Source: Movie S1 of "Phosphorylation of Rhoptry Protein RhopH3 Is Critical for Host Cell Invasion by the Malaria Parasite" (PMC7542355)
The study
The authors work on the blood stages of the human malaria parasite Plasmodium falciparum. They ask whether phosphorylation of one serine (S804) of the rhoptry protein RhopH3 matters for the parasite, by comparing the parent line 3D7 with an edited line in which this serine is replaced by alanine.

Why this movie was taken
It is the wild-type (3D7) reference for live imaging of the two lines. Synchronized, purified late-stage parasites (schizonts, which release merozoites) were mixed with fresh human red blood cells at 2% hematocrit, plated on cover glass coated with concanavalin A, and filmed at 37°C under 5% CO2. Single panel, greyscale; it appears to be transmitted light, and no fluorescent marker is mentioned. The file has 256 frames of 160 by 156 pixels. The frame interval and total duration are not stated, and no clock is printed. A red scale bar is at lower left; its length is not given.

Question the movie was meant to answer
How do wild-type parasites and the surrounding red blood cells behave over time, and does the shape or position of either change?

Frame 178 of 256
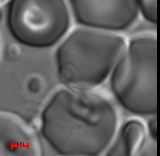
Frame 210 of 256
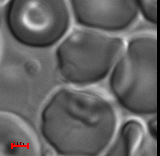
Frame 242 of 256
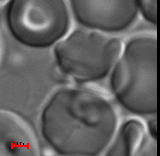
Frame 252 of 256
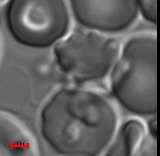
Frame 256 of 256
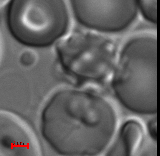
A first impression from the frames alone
A second merozoite contact comes just before crenation begins at the same corner. The frames show a small bright body against the upper-left margin of the central cell at about frame 190, a bright spot at its junction with the disc-shaped cell at 205, and a bright body over the upper-left corner at 210. The upper margin is sunken by 210 and scalloped by 219-226, close to this contact and far from the lower-left entry candidate. Established: a merozoite can trigger echinocytosis through apical discharge without completing entry. Inference: a late second hit could have started or accelerated crenation, so the long delay after the lower-left embedding may not be one response time. The lower-right withdrawal began earlier, so this contact cannot explain the whole response.

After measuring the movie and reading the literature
Late passing merozoite probably did not start crenation
In one red cell, a merozoite-like body drifts past the upper-left corner shortly before spikes appear, but the cell had already begun to change shape elsewhere, so this passage did not start the change, although it might have influenced the last steps.

The limits come first. One red cell crenates in one movie; there is no calcium dye, so discharge cannot be tested, and no second wild-type movie, so a preferred site or time cannot be tested either.

Early on, a merozoite deforms this cell strongly (frames 14-21); a small body sits at its lower-left edge until about 60 and then looks like an internal ring. The source paper reads this as invasion followed by echinocytosis, the spiky shrinkage of the host cell. Did a second merozoite at the upper-left corner start or hasten it?

The visitor is real. It is at the left margin at 189-196, over the corner at 197-199, in the slit beside the disc cell at 200-207, over the cell at 208-212, and on the top cell by 214, without splice or drift. Whether it touches the membrane is unproven, since it is mostly out of focus. An upper-margin knob follows at about 213-219.

It did not start the change. The lower-right margin withdraws from about 143, and the upper margin sinks first at its right end at 185 (180-188), both before the visitor arrives. The right corner and lower-left follow at 202 and 208. The upper-left edge barely moves until about 242. The visitor makes no indentation beyond about 1-2 px, whereas the same measure shows about 5-10 px early in the movie.

A further check cut both ways. Another free body nears the left side at 130-147 and 179-188, the frames of the two early onsets. So I cannot say that change preceded every late contact. But a body lies near that margin in 90 of 156 frames, so such coincidences are expected. None of three neighbouring cells with frequent passages crenates, and I saw no new crenation in either mutant movie, a weak test.

The delay is a fair worry. At about 0.75 s per frame, matched by eye, withdrawal begins about 60 s and knobs about 115 s after entry; published means are 31-38 s, with 20-60 s quoted. The visitor cannot explain the beginning, though a silent discharge might have hastened the end.

Merozoites triggering echinocytosis without entry is established. What is left is an untested timing idea in one cell. I favour a single response to the early entry, with the passage a coincidence (about 75%).

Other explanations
1. This body started the crenation: excluded as the start in this cell, because shape change precedes it (about 2%). 2. It hastened or placed the final knobs: about 8%; for, the knob follows its crossing by 1-7 frames, about 10 px away; against, upper-right sinking first, no indentation, 0 of 3 neighbours crenate. 3. Other late contacts, by the dark body at 130-147 and 179-188, drove the onsets: about 7%; for, timing; against, it approaches the left side while change starts at the lower right and upper right, and near bodies are present in 90 of 156 frames; not excluded. 4. Local packing sets where the margin sinks: compatible with the best explanation, untested. 5. The body lies above the cell or is debris: it is mostly out of focus; true touch and identity are unproven. 6. Drift, focus or splice: excluded for 186-216.

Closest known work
Nearest: PMC4344246 (passages opened): live filming of P. falciparum invasion; echinocytosis starts on average 31-38 s after entry, follows 76.7% of 3D7 invasions, and occurs with R1, which allows rhoptry release but not entry; repeated contacts on one erythrocyte are counted. Same: deformation, entry, delayed crenation, trigger without entry. Different: a late contact re-timing the response is not discussed in the passages read. Left as new: only an untested timing idea in 1 cell.
PMC8184214 (passages opened): attached, non-entering merozoites elicit echinocytosis; rhoptry contents believed to be the trigger. PMC7644091 (passages opened): times the phases; defines attempts as attachments that trigger echinocytosis. PMC4687929, PMC10393984, PMC11449297: passages opened, nothing on late second contacts. PMC10113305: abstract only; chemical echinocytosis.

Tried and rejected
Radial gradient tracking of the top margin (264-294 degrees) jumped between two edges and was set aside. Column tracking was at whole-pixel precision, too coarse for onset; it agrees only in that the right part moves more. The lower-right broken-line fit found the plateau (183), so its start was read from kymographs and the trace. Control-region fits in neighbours (breaks at 224, 146, 151) were driven by passing bodies or slow drift and are not onsets; the top cell's lower margin also changed slowly, so local image change is not unique to the central cell. My first version said change came before contact; a check showed another body near the left side, so this is narrowed to the named body. Time calibration is by eye; the last frames fit poorly and the 255-256 step suggests a gap.

